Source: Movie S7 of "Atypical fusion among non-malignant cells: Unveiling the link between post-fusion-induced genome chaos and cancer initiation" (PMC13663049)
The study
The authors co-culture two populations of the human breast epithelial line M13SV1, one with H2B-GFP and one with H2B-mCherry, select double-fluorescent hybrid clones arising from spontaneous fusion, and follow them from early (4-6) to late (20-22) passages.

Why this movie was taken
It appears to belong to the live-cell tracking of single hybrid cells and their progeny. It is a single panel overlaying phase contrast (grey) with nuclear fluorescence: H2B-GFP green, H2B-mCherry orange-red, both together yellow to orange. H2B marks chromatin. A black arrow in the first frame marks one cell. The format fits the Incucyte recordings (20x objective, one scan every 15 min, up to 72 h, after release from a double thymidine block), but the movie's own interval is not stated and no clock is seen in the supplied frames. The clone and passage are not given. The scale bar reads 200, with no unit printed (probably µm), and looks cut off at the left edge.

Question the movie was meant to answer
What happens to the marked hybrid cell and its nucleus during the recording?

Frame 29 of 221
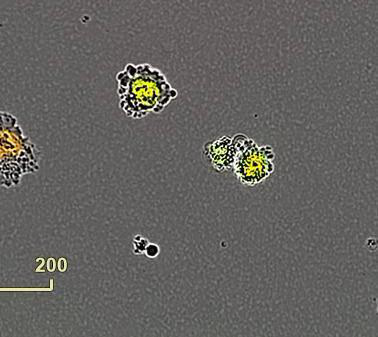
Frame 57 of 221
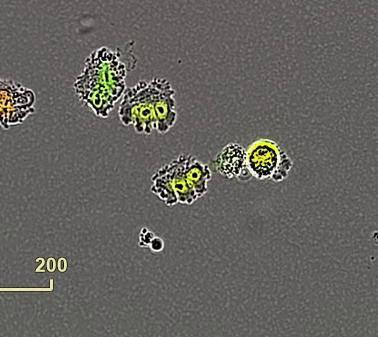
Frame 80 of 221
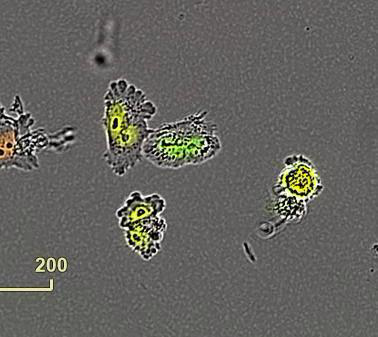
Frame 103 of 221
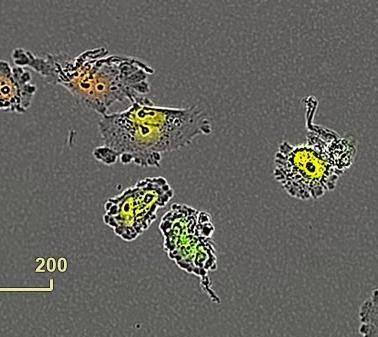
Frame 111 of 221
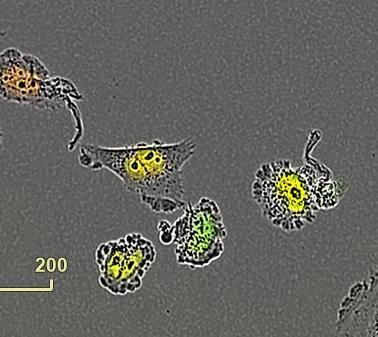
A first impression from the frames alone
The H2B ratio drifts in cells that divide but is nearly steady in the enlarging hybrid. After its early shift, the marked hybrid keeps an almost constant H2B-GFP to H2B-mCherry mix, while the dividing lineage becomes strongly mCherry-weighted, visibly so around and after its mitoses (frames 120-143 and later). The GFP-rich cell does not follow, so uniform bleaching or display scaling cannot explain all of it. Inference: replication and division dilute old histone and reveal unequal new synthesis. On that reasoning an endocycling hybrid should also drift, so its stable ratio is weak evidence against extensive chromatin renewal after frame 103, in tension with the endocycle reading. Cell-specific expression could also explain it.

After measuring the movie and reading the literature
Colour drift follows individual cells, not cell division
In a movie of fused breast cells, one branch of a dividing lineage turns from yellow to red because red chromatin label builds up while green label stays level, long after its last division; the sister branch, which also divided, changes far less, so a steady colour in the giant cell says little about whether it is making new chromatin.

The decisive tests, raw channels, a DNA-synthesis marker and a bleaching control, cannot be run on this overlay, and the counts are small: one hybrid, one dividing mother with two branches, one GFP-rich cell.

Within those limits the colour contrast is real but narrower than described. I took red and green signal as their excess over blue. On a log2 red/green scale the marked hybrid moves from -0.45 to about -0.1 as it rounds up, then creeps to about +0.1. One branch of the dividing lineage reaches about +1.5; the other, which also divides, ends near +0.5. The strong red shift thus holds in one of two branches. Most of it occurs in a single interphase after mitosis, with no rounding in the frames viewed. During that interphase summed red doubles, from about 50k to 108k, and summed green stays at 34-35k. Red label is being added; green is neither gained nor lost on balance. That fits unequal synthesis, and an S phase could be part of it, but division is not what separates the branches.

Shape also alters the displayed ratio. In Movie S8 one marked cell swings from -0.52 to -0.11 on rounding and to -0.79 on spreading. The S7 hybrid's early shift and the step at mitosis, where displayed green drops with red kept, should therefore not be read as histone turnover alone. The GFP-rich cell is a weak control, since its red may be bleed-through.

The inference that a stable ratio speaks against renewal fails. A nucleus making both labels in the existing proportion keeps its ratio. The S6 hybrid, an endocycle by the authors' title, shows this in one of one suitable case: both labels rise about 1.9-fold while the ratio stays between +0.02 and +0.20. Of three movies measured, the marked enlarging cell is near-steady in S6 only. Against this, the S7 hybrid's totals are flat after about frame 150, so late growth without much new label stays possible; but that comes from totals, not colour.

Independent drift of two reporters, including silencing of one with the other continuing in a lineage, is published for ordinary human clones (PMC4274012). The source paper reports no ratio in the passages and supplementary figures seen; its main figure images were not available. What is left as new is one branch of one fusion-hybrid lineage. The colour ratio neither supports nor undermines the endocycle reading.

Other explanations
1. Replication/division dilutes old histone and reveals unequal synthesis (first reader). For: red rises in the red branch, a step lies near mitosis, and an S phase there cannot be ruled out. Against: dilution by division is not needed, since most drift comes in one interphase, and 2 branches with equal divisions differ. Unequal synthesis likely; division as the driver 15%. Needed test: EdU/PCNA, not available.
2. Stable ratio means little chromatin renewal in the hybrid. Against, 1 of 1 suitable counter-case: the S6 hybrid, endocycle by author title only, keeps lr +0.02 to +0.20 over f60-283 while summed red rises 1.91-fold and green 1.98-fold (f80s to f280s); but earlier, f20-59, it was +0.24 to +0.31, possibly affected by touching masks. For: in S7 the hybrid's sums are nearly flat over f150-210 (197k/198k to 190k/177k), which does fit little net gain late; this comes from totals, not the ratio. As an inference from the ratio 5%; late slow-down itself stays open.
3. Uniform bleaching or display scaling. Against: simultaneous S7 cells drift at different rates; green total is flat in the red branch; S8 marked cell and S9 pair shift to green. 10% as main cause; mild GFP loss possible (hybrid green 207k to 177k, f160s to f220).
4. Purely shape/display artefact. Against: the red branch is spread while drifting, and red pixel level rises as green falls. 10%.
5. Loss of the chromosome with the GFP gene at mitosis. Would also give flat green and rising red. Not testable; included within unequal synthesis.

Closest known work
PMC4274012 (opened) is nearest: human cell clones with CMV-YFP and CMV-CFP at independent sites, filmed for 3-4 cell cycles. Colour is usually inherited by the lineage; the reporters vary independently; in 1-2% of cases one reporter falls continuously while the other stays (its Figure 5), ascribed to silencing in the mother passed to daughters. Same: one of two reporters stops gaining in a lineage while the other continues. Differs: cytometry/time-lapse of free reporters in ordinary clones; here H2B fusions in fusion hybrids, with green total flat over one interphase rather than diluted over cycles.
PMC5177773 (opened): H2B-labelled drug-induced giant cells enlarging by endoreplication; no two-colour H2B ratio in the passages read.
PMC9957731, PMC12871375, PMC2408727: search openings only, not opened.
Left as new: only that this happens in one branch of one H2B-labelled fusion-hybrid lineage.

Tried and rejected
Hard saturation as the cause of the hybrid's red=green plateau: not shown, since green offset at f1 (178) exceeds f150 (158) in matched pixels; soft compression remains possible. Threefold rise of the hybrid's sums over f90-130 as synthesis: rejected, because rounding alone lowers sums 2- to 3-fold in S8. My earlier S6 figure of 1.8-fold from median x area is replaced by direct sums. Group test of dividers against non-dividers: tracks too short. S9 separate windows gave R cell -0.42 (f119), -0.63 (f187), -0.28 (f238) and L cell -0.44, -0.51 (f119, f238), so the reversal is clear only in R. Tracks lo1/lo2 merged, up1/up2 overlap around f165, first runs lost the hybrid; one script failed.

